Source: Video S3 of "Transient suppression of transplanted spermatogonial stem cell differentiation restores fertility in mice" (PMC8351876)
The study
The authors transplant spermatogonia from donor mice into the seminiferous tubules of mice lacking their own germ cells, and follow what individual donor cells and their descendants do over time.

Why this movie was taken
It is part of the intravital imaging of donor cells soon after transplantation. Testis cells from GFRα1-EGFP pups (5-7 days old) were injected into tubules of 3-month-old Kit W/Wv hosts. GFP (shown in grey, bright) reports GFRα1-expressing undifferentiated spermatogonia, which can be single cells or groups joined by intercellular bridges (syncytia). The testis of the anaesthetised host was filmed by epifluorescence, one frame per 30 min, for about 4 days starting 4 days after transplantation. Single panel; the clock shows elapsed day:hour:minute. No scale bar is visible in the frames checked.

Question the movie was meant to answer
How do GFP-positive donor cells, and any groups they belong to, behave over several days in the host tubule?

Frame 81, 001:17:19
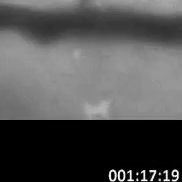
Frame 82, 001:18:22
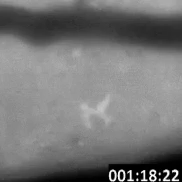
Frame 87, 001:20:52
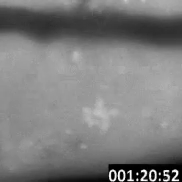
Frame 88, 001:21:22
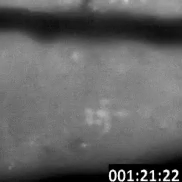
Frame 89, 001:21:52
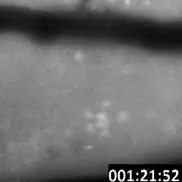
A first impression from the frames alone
The doubling may have happened between the four-armed stage and the eight-body stage, not in the long packed phase. Seen: at 001:18:22-18:52 the group is an open shape with four elongated arms joined near the centre. By 20:52 the arms have shortened into a broad lobed cluster, and at 21:22-21:52 seven or eight smaller, rounder bodies can be picked out. If each arm is one cell, the unit still had about four cells after the nine-hour packed phase, so the earlier notes probably place the division too early. Established: bridged spermatogonia often divide synchronously, and cells usually round up and withdraw processes for mitosis. Inference: the arm retraction over about two hours could be coordinated mitotic rounding of a four-cell unit. Packing would then be a separate behaviour that does not mark division. No cleavage is visible, and sharper focus at 21:22 could have resolved cells already present.

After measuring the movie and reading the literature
Four-armed stem cell group probably already eight cells
In the one group filmed, linked sperm stem cells open into a four-armed shape and then separate into about eight blobs, but the authors' own figure already marks eight cells in the four-armed frame, so the doubling probably came earlier.

The first reader proposed that four linked donor spermatogonia stayed four through their tight packing, opened into an X with one cell per arm, and only then rounded up and doubled. The shapes are there, in the one group filmed. Two upper arms show by frames 80-81, all four by 82-84, a folded cluster by 85-87, and separate bodies from 88. About seven or eight bodies follow.

The key test cannot be run. There is no nuclear marker, and my blob counter found 5-9 'cells' in synthetic four-arm shapes that contain none, so pixels alone cannot say whether the X holds four cells or eight.

The source paper argues against the proposed timing. Figure 3C prints this very group: the 41 h panel is the four-armed shape, labelled 'division', with eight arrowheads, and the 51 h panel is labelled 'fragmentation'. At 30 min per frame, 41, 51 and 72 h are frames 83, 103 and 145, and they match by eye. The authors therefore counted eight cells where the reader assumed four, though from one blurred image.

Does anything look like mitosis between the X and the eight bodies? In Video S1, one cell rounds, brightens from about 40 to 64 and splits within about two hours. In Video S3 the area grows from 454 to 574 pixels over frames 84-87 without brightening. At 88-89 one central body of seven brightens while the median stays at 28-29. Four cells rounding together should have looked different.

This does not show that they divided while packed. The packed group is brighter (51-63 against 41-49 before), but for at least 15 frames, much longer than the single division, and overlapping cells brighten too. Other cells in Video S1 also become bright and compact with no split seen. The group is partly cut off in frames 69-81, and there is a 63-min gap before frame 82. Integrated GFP is flat and does not help. Frame 88 is the sharpest of the window, which may help its bodies stand out.

Best reading (inference, about 75%): the group had already doubled when the X opened, and the later frames show an eight-cell syncytium rearranging and then breaking up. Synchronous incomplete division and fragmentation are already reported here and, for undisturbed testes, in Hara et al. 2014. What is left over is an unremarked shape sequence seen once; none of it recurs in the sampled frames of the two other movies.

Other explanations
1. Four cells, one per arm, round up and divide in frames 84-89 (the first reader's view), about 15%. For: separate bodies first appear at 88; one body brightens at 88-89. Against: the authors mark eight cells in the X; four rounded bodies are never seen; six of seven bodies do not brighten.
2. A division spread over the arms, or inside the 63-min gap between frames 81 and 82, about 10%. The gap version also puts eight cells at the X, but not in the packed phase. Against a staggered one: Hara et al. found division within syncytia always synchronous.
3. Sharper focus at frame 88 reveals cells already present. This is compatible with the best reading and probably contributes, but the outline also changes gradually over frames 84-88, so focus alone is not enough.

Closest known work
PMC8351876 (source paper, opened): same group and same event; it marks eight cells at the four-armed stage, before the window proposed here.
PMC4010676 (Hara et al. 2014, opened in passages): in undisturbed testes, division within GFRα1+ syncytia was always incomplete and synchronous, doubling their length, with fragmentation by bridge breakdown. Same behaviour, at lower rates, and no packed or four-armed stage in the passages read.
PMC3744460 (JMJD3, abstract opening only, not opened): regulation of cyst fragmentation.
Left as new: only the shape sequence (packed, four-armed, folded, separate), seen in one group.

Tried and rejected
- LoG counting to decide four or eight cells at the X stage: failed, as synthetic four-arm shapes without cells give 5-9 peaks at sigma 2-3.
- Brightening as a marker of mitosis: not specific. It is far longer in the packed phase than in the one timed division, and other Video S1 cells brighten without a seen split.
- Integrated GFP as a doubling marker: flat within its scatter.
- Profiles along the arms: no clean boundaries, and paths partly off the ridge.
- Video S2 as a four-to-eight control: too blurred, with changing brightness and some cropping.
- Repeated-frame check, frames 60-100: none flagged.

